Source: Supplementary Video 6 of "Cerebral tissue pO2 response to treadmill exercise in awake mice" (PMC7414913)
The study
The authors use two-photon microscopy and Doppler OCT in awake, head-fixed, wild-type male C57/BL6 mice (8 weeks old) to measure cortical blood flow and tissue oxygen at rest and at several treadmill speeds, through a thinned-skull window over the left barrel cortex.

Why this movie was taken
It is one of four examples (Videos 3-6) of raw two-photon line scans of capillaries at the fastest speed, 15 m/min. Plasma is labelled with injected FITC-dextran (2 MDa) and appears bright; red blood cells are unlabelled and appear as dark shadows. Each frame is a space-time image, not a picture of tissue: one axis is position along a scan line about 20 µm long, the other is time. Lines were scanned at 800 Hz and cut into 250 ms segments (200 lines); each frame is probably one segment, with time running vertically. Scans were either along or across the capillary; the caption does not say which this is, but the central bright band suggests across. No clock or scale bar; playback interval not stated.

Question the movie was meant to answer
How does the capillary's position on the scan line behave while the mouse runs, and can its width and the passing red cells be measured?

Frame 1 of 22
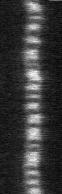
This capillary in the barrel cortex carries red cells in single file through a lumen about as narrow as the cells themselves, and oxygen leaves them for nearby neurons and glia. Its wall is a thin endothelial tube with pericytes, none of it labelled here; FITC-dextran marks only the plasma, and such large dextrans are known from other work to be largely kept out of the glycocalyx, so the plasma column may slightly understate the true lumen. Running is expected to raise oxygen demand and flow in the cortex. It also shakes the brain, so the movie tests whether the vessel stays on the scan line well enough to measure.

At this moment the capillary is perfused and flowing briskly: roughly 15 red-cell shadows alternate with plasma gaps, about 60 cells per second if the frame spans 250 ms. The shadows cross the lumen almost level, as expected for a scan across the vessel. Their spacing is uneven, with short and long plasma gaps, so cells arrive irregularly. The plasma column is about 5 µm wide. Early on, its two sides shift out by about 1 µm and back within roughly 70 ms, then wander by a little less, probably from brain motion, since both tend to move together. So far, the width and most individual cells look measurable.

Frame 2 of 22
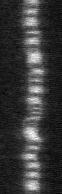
The brain carries this capillary sideways and back while flow continues. Partway through the segment, both edges of the plasma column move together by about 1.5 µm and stay displaced for several red-cell passages. They then return faster than they left, within roughly 20 ms if the frame spans 250 ms, followed by smaller wobbles. The column stays about 5 µm wide, so the vessel is being displaced rather than dilating; pericytes are known to change capillary diameter over seconds, far too slowly for this. Body movement during running is the likely cause, though breathing or the pulse could contribute.

About 17 red-cell shadows pass, little different from before. Just before the return, several shadows crowd together with only thin, dim plasma gaps, probably a brief train of cells, although a slight focus shift could also dim them. Bright plasma follows at once, so the capillary stays perfused. Slanted bands near the return probably reflect vessel movement during scanning, and individual cells there are harder to separate.

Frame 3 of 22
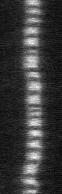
The brain again shifts this capillary out and back while red cells keep passing. Both edges of the plasma column drift together by about 1.5 µm over roughly 90 ms, then return within about 30 ms, assuming a 250 ms segment. The column stays near 5 µm wide, so this is displacement again rather than dilation. If the segments are consecutive, the two quick returns are about 0.3 s apart. That would fit a stride or breath better than the pulse, since the heart of a running mouse is known to beat around ten times per second, but two cycles cannot settle it.

About 17 red cells pass, close to 70 per second and little changed. They arrive more evenly than in the previous segment, mostly separated by clear plasma. Two dim, thin gaps probably mark closely following cells. During the return the shadows tilt but remain distinguishable, so both cell counts and width still look measurable.

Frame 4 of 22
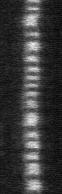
Red cells now reach this capillary in an uneven stream while the vessel itself makes only smaller, slower movements. About 16 cells pass, close to 65 per second if the segment lasts 250 ms, so average flux is essentially unchanged. Near the middle, about five follow one another every 10 to 12 ms with short, dimmer plasma gaps between them; a longer plasma gap then follows, and spacing widens. Uneven sharing of cells at upstream branch points probably creates such trains, though a brief speed-up could also shorten the intervals, and a scan across the vessel cannot separate the two.

The plasma column remains about 5 µm wide with nearly level shadows, so width and cells are easily measured. The vessel starts displaced and comes back by about 0.8 µm over the first 30 ms, wobbles by roughly 0.5 µm through the middle, then creeps outward by about 1 µm over the last 100 ms or so. If the segments are consecutive, the early return follows the last one by less than 0.1 s, too soon for the suggested 0.3 s rhythm, whose next return would fall just after this segment.

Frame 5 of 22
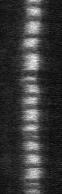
The brain carries the capillary back toward its earlier position, completing the outward creep that ended the last segment. Over roughly 40 ms near the start, both edges of the plasma column shift together by about 1 µm. If the segments are consecutive, this return comes about when a 0.3 s rhythm predicted, but it is smaller and slower than the earlier two. Both edges then drift out again late in the segment and start back just before it ends, only about 0.2 s later, so any rhythm is loose. The column stays near 5 µm wide, with no sign of dilation.

About 15 red cells pass, near 60 per second. The first few arrive about 20 ms apart, separated by long plasma gaps; later ones mostly come every 12 to 18 ms. Uneven cell delivery from upstream branches, or a brief change in speed, could explain this. Late in the segment, two dim gaps probably mark closely following cells, the hardest to count individually.

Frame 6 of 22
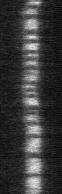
Red cells first crowd through this capillary, then thin out, so oxygen delivery is uneven within a single segment. From about 40 to 160 ms, roughly 11 pass, mostly 8 to 14 ms apart, with short, often dim plasma gaps. The last three come about 25 ms apart, separated by long, bright plasma. Slower flow should lengthen the cell shadows as well as the gaps, yet these late shadows stay short, so sparser cell delivery from upstream branches is more likely. The total, about 16, is little changed, though some shadows in the crowded stretch are hard to separate.

The brain quickly completes the return begun at the end of the last segment, bringing the vessel back by about 1 µm in 20 ms. The vessel then stays back, dipping about 0.5 µm further near 110 ms, before both edges move out by about 1.3 µm over roughly 60 ms and remain displaced. If segments are consecutive, successive outward shifts and returns are each about 0.2 s apart. That is close to stride rates known for mice: at a somewhat faster belt speed, one stride takes about 0.2 s (PMC1201165). Breathing remains possible. Width stays near 5 µm.

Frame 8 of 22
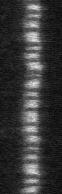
Red cells pass this capillary slightly more often than before. About 18 to 19 cross in each of the last two segments, or 70 to 75 per second if each lasts 250 ms. In the first, a few cells come about 20 ms apart, then a long train arrives every 10 ms or so, and one plasma stretch of about 20 ms follows near the end. In the current segment they come mostly every 9 to 17 ms, without so long a train. Well-separated cell shadows now last about 5 ms, against 6 to 7 ms in the three segments before, so faster flow probably contributes, alongside any denser loading upstream. Half a second is too short to call it a sustained rise.

The brain returns the vessel by about 1 µm early in the first segment, then lets it out and back again. In the current segment a small early return of about 0.5 µm comes first; both edges then drift out and come back by about 1.2 µm between roughly 90 and 140 ms. If consecutive, the two main returns are about 0.33 s apart, close to the earlier 0.3 s. Smaller wobbles follow; the pulse or individual footfalls could cause them. Both edges still move together and width stays near 5 µm, so dilation is not evident, and only the dimmest plasma gaps are hard to count.

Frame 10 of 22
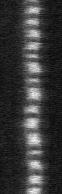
Red-cell flux through this capillary has fallen back, so the earlier rise was not sustained. About 14 cells pass in the segment just before this one and about 15 in the current one, or 55 to 60 per second if each lasts 250 ms, against 18 to 19 before. The first of these is irregular: one plasma gap lasts just over 20 ms, and the unusually long shadow after it is probably two cells in close contact, which would make the count slightly low. Cells now arrive more evenly, mostly every 10 to 22 ms. Single-cell shadows have lengthened from about 5 to 7 ms, so slower flow probably contributes to the fall, along with uneven delivery from upstream branches.

The brain carries the vessel slowly outward in the first segment, then returns it by about 1.4 µm within roughly 40 ms. A second, smaller return of about 0.7 µm follows in the current segment, after which both edges drift out by about 1.2 µm. If the segments are consecutive, these returns are about 0.2 s apart, but the preceding interval was at least 0.3 s, which weakens the case for a regular stride rhythm. Width stays near 5 µm, so both width and most cells remain measurable.

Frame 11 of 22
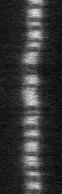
Red cells keep passing at much the same rate, but their spacing becomes more uneven. About 15 or 16 cross, roughly 60 per second if the segment lasts 250 ms. Near 90 ms, one unusually long shadow contains a very faint plasma gap, so it is probably two cells nearly touching. Soon afterwards, plasma runs uninterrupted for over 20 ms, the longest clear gap here. The capillary never stalls: cells arrive mostly every 12 to 20 ms on either side, so uneven loading from upstream branches explains this better than a pause in flow.

The brain carries the vessel back early in the segment, by about 2 µm in all, one of the largest shifts so far, with most of it taking roughly 40 ms. The vessel then stays back for over 100 ms, wobbling by about 0.5 µm, before both edges move out again by about 0.7 µm near the end. If the segments are consecutive, this return comes about 0.2 s after the last, partly restoring the case for a loose stride rhythm. Both edges move together and width stays near 5 µm, so dilation is not evident.

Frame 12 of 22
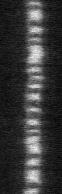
Red cells still reach this capillary at about 60 per second if the segment lasts 250 ms, but in clusters rather than evenly. About 15 pass. A plasma stretch just over 20 ms long separates the first few from a train of eight or nine, which arrive mostly every 9 to 17 ms with short, often dimmer plasma gaps. Another stretch of similar length follows the train. Average flux is little changed, so uneven sharing of cells at upstream branches still explains this better than a change in flow.

The brain's movement is smaller and less orderly. The vessel stays displaced for about 100 ms, with brief wobbles, then shifts back by just under 1 µm over the next 30 ms or so, about 0.3 s after the last return if the segments are consecutive. It stays partway back and wobbles slightly. A quick sideways step during the second plasma stretch coincides with a faint notch, probably vessel movement rather than another cell. Both edges move together and width stays near 5 µm.

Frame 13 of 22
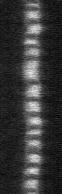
Red cells now reach this capillary one at a time, with the clustering of the last segment largely gone. About 14 pass, or roughly 55 per second if the segment lasts 250 ms, at the low end of the range so far. The main interruption is a plasma stretch of just under 25 ms, similar to the earlier long gaps. Cells otherwise arrive every 13 to 21 ms, mostly separated by clear plasma. Their shadows are not obviously longer, so sparse delivery from upstream branches probably explains the long gap better than a stall, though a small change in speed cannot be excluded.

The brain returns the vessel by just under 1 µm at about 50 ms, carries it out again after the long plasma gap, then returns it by about 0.7 µm near 215 ms. If the segments are consecutive, each of these returns comes a little under 0.2 s after its predecessor, against 0.3 s for the one before, again a loose rhythm at best. Both edges move together and width stays near 5 µm, so cells and width are readily measured.

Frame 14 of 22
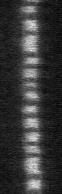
Red cells still reach this capillary one at a time, but two plasma stretches of about 20 ms each, one early and one late, now interrupt them. About 14 cells pass, or 55 per second if the segment lasts 250 ms, unchanged from the last segment. Between the stretches, cells mostly arrive every 15 to 18 ms, apart from one close pair separated by a dim plasma gap. The shadows bordering the long stretches are not clearly lengthened, so sparse loading from upstream branches remains likelier than a pause in flow.

The brain finishes the return begun late in the last segment, wobbles the vessel by about 0.5 µm, then carries it steadily outward by just over 1 µm during the last 100 ms or so. No quick return follows before the segment ends. If the segments are consecutive, at least 0.25 s has passed since the last one began, so a fixed stride rhythm looks less likely. Both edges move together, and width stays near 5 µm.

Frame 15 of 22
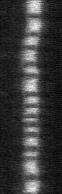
The brain snaps this capillary back after the long outward drift of the last segment. The vessel starts displaced, holds for about 35 ms, then both edges return together by roughly 1.5 µm within about 45 ms. If the segments are consecutive, this comes about 0.33 s after the previous return began, against 0.17 to 0.3 s for other recent ones, so the movement is recurrent but not regular. After a small rebound, the vessel wobbles by less than about 0.5 µm for the rest of the segment. Width stays near 5 µm.

About 13 or 14 red cells pass, close to 55 per second if the segment lasts 250 ms, essentially unchanged. They come 16 to 24 ms apart at first, mostly 11 to 15 ms apart in the middle, and over 20 ms apart at the end. Several later shadows look longer than the early ones; faint plasma streaks within one suggest closely following cells, though slight slowing is possible. Uneven upstream delivery remains likeliest.

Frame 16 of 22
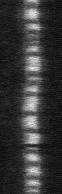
Red cells keep crossing this capillary at about 60 to 65 per second if the segment lasts 250 ms, little changed, but they again alternate between close groups and sparse delivery. About 15 or 16 pass. Near 50 ms, an unusually long shadow lasts over 20 ms and holds only faint plasma, probably two or three cells nearly touching. Around 190 ms, a close pair passes about 8 ms apart, split by a thin, dim gap. Between these groups, three cells come 20 to 25 ms apart, separated by bright plasma. Their shadows stay short, so sparse loading upstream fits better than slowing, and weakens the hint of slowing in the last segment.

The brain drifts the vessel outward by about 0.5 µm, returns it by about 1 µm over roughly 40 ms, then steps it out again by about 0.7 µm near 170 ms. If the segments are consecutive, this return comes about 0.3 s after the last. That resembles the preceding interval, but the shorter ones earlier still argue against a fixed rhythm. Both edges move together and width stays near 5 µm.

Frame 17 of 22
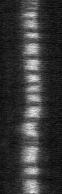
The brain carries this capillary slowly outward and snaps it back again. Both edges drift together by about 1 µm over the first 140 ms, then return within roughly 20 ms if the segment lasts 250 ms. If the segments are consecutive, this return follows the last by just under 0.3 s, so three recent intervals are near 0.3 s. That suggests steadier movement than before, perhaps stride or breathing, though a smaller backward shift near the join between segments complicates the pattern. Width stays near 5 µm, so dilation is still not evident.

Red-cell flux is essentially unchanged: about 14 or 15 cells pass, or 55 to 60 per second. Three or four come about 14 ms apart mid-segment, then delivery becomes sparser, with a plasma stretch of about 20 ms near the end. Just before it, a long shadow holds only faint plasma, probably two cells nearly touching. The cells that follow cast short shadows, so uneven upstream loading remains likelier than slowing.

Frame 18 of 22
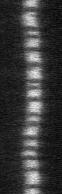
The brain again eases this capillary outward and brings it back, in nearly the same pattern as the last segment but a little farther. Both edges drift together by about 1.6 µm over roughly 110 ms, then return by a similar distance in two steps over about 60 ms, less abruptly than before. They then rebound outward by just under 1 µm. If the segments are consecutive, this return follows the last by about 0.25 s, slightly sooner than the recent 0.3 s, so the movement still looks recurrent but only loosely timed, as stride or breathing could produce. Width stays near 5 µm, so the vessel moves without evident dilation.

About 15 red cells pass, or 60 per second if the segment lasts 250 ms, essentially unchanged. Two close pairs, 8 to 10 ms apart with thin, dim plasma between, pass while the vessel is drifting out or held displaced; otherwise cells come mostly 13 to 23 ms apart, including during the return. The close spacing therefore does not coincide with the fast brain motion, and uneven upstream loading explains it better. Most cells remain countable.

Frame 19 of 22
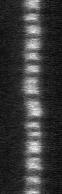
Red cells now reach this capillary at the low end of their range so far: about 13 pass, or just over 50 per second if the segment lasts 250 ms. The first few come steadily, every 15 to 18 ms. Then two plasma stretches of about 20 ms each follow back to back, with only one cell between them, so successive cells are almost 30 ms apart. A closer group 12 to 13 ms apart follows before spacing widens again. The shadows bordering the long stretches are not lengthened, so sparse loading upstream still fits better than a stall.

The brain breaks its recent slow-out, fast-back pattern. It holds the vessel nearly steady, lets it ease back about 0.5 µm, then jerks it outward by just over 1 µm within roughly 25 ms and returns it partway almost at once. If the segments are consecutive, this return comes about 0.25 s after the last, but its changed shape argues against one stereotyped movement. Both edges move together and width stays near 5 µm.

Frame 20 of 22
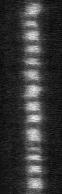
Red cells come slightly more often again, about 14 or 15 in this segment, or 55 to 60 per second if it lasts 250 ms, so the previous dip was within this capillary's usual variation. Most arrive singly every 13 to 22 ms, separated by clear plasma. A plasma stretch of roughly 15 ms late in the segment is followed by three more closely spaced cells, with one thin, dim gap between the first two. Their shadows stay short, so uneven loading upstream still fits better than slowing.

The brain resumes its fast-back, slow-out movement. Both edges of the plasma column return by about 1 µm within about 20 ms near the start, then drift outward by about 1.5 µm over most of the segment, with no second quick return. If the segments are consecutive, this return follows the last partial one by only about 0.12 s; the two may be steps of one longer return. Width stays near 5 µm, so dilation is still not evident.

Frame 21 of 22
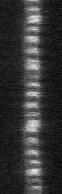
Red cells now pass this capillary more often: about 18 cross, or 70 to 75 per second if the segment lasts 250 ms, against 14 or 15 just before and matching the earlier peak. Most arrive every 10 to 15 ms, with three dim plasma gaps between closely following cells. The longest plasma stretch, about 16 ms, is brief compared with earlier ones. Shorter plasma gaps account for most of the rise, while the shadows are not clearly shorter. Denser loading upstream therefore seems likelier than faster flow, although a scan across the vessel cannot rule that out. After the long gap, plasma reappears first at the centre behind one cell, perhaps because its rear is hollowed, as known for red cells squeezed into capillaries.

The brain returns the vessel in two small steps, the second about 0.25 s after the last return if the segments are consecutive. After smaller wobbles, both edges drift outward by about 1 µm near the end. Width stays near 5 µm, so more cells pass without evident dilation.

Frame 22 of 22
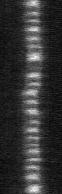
Red cells now pass this capillary at the highest rate in the movie: about 20 or 21 cross, or 80 to 85 per second if the segment lasts 250 ms, against 18 just before. Most arrive every 8 to 14 ms, and no clear plasma stretch exceeds about 11 ms. One long shadow near 85 ms, holding only faint plasma, is probably two cells nearly touching. Denser loading upstream remains plausible, but several later shadows are brief as well as closely spaced, so faster flow may contribute. Two rising segments are too few to call this a sustained response to running.

The brain eases the vessel outward by about 0.7 µm, returns it by about 1.4 µm over roughly 45 ms, then lets it drift partway out again. Width stays near 5 µm, so flux rises without evident dilation. Through to the end the vessel stays on the scan line, leaving width measurable and most cells countable, with touching cells the main uncertainty.

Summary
This capillary delivers oxygen to barrel cortex by passing red cells in single file, separated by labelled plasma. If the frames are consecutive 250 ms segments, the movie spans about 5.5 s, and flow never visibly stalls. Flux begins near 60 cells per second (frame 1, 0–0.25 s), is 70–75 in frames 7–8 (1.5–2.0 s), falls to 50–60 for most of frames 9–20 (2.0–5.0 s), then climbs to 80–85 in frame 22 (5.25–5.5 s). Close trains alternate with plasma stretches of 20–25 ms, as in frames 6 and 13. Uneven sharing of cells at upstream branches probably contributes, and so does speed: single-cell shadows last about 5 ms in frames 7–8 but about 7 ms in most of frames 9–20. The plasma column stays near 5 µm wide, so these flux changes occur without evident dilation here. Meanwhile the brain repeatedly shifts the vessel sideways and back, sometimes drifting slowly outward and returning fast, as in frame 17 (4.0–4.25 s).

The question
The movie answers most of the question for this capillary. During running, the brain moves the vessel about 1–2 µm along the scan line within each segment, with both edges moving together, and the vessel never leaves the line. Large shifts appear in frames 2, 3, 11, 15 and 18; frames 4, 13 and 16 move least, about 1 µm. Width is readable throughout, at about 5 µm if the line is 20 µm long, though changes well below a micrometre could be missed. Most red cells can be counted: frame 13 is easy, while crowded or touching cells make frames 6 and 22 less certain. Motion out of focus, absolute cell speed and any change from rest remain unanswered.

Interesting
1. Flux varies between segments from about 50 to 85 cells per second at nearly constant width, within the wide range known for single capillaries in resting barrel cortex (PMC6636997). Segments with more cells tend to have briefer shadows, so upstream flow probably sets part of it; in frame 21, shorter plasma gaps alone account for most of the rise. The variation is fairly sure; the share due to speed is not, because crowding also narrows shadows. Simultaneous scans along this capillary and its upstream branch, at rest and running, would separate speed from cell loading.

2. The vessel's displacement carries a loose rhythm near 3 per second, with large returns often about 0.3 s apart and extra ones between. The rhythm weakens if the segments are put in another order, which supports their being consecutive, although jumps of up to 1 µm at some joins leave room for short gaps. Its cause is open: strides are known to take about 0.2 s at a somewhat faster speed (PMC1201165), and breathing roughly doubles in trotting mice without locking to strides (PMC7707822). Returns are faster than departures on average, though frame 19 breaks this. Synchronised paw video, breathing and ECG recordings would test it.

3. Cells often travel in close pairs followed by long plasma gaps, so oxygen supply may fluctuate over tens of milliseconds. This need not mean special clustering: intervals average about 15 ms with a spread near 35%, more regular than random arrivals of cells this size, and a short interval does not predict another. Touching cells counted as one limit this. Averaged over all passages, plasma vanishes and returns first at the lumen's centre, as expected for cells with a rounded nose and hollowed rear. Scans along the vessel, with phosphorescent oxygen measurements, would test both points.

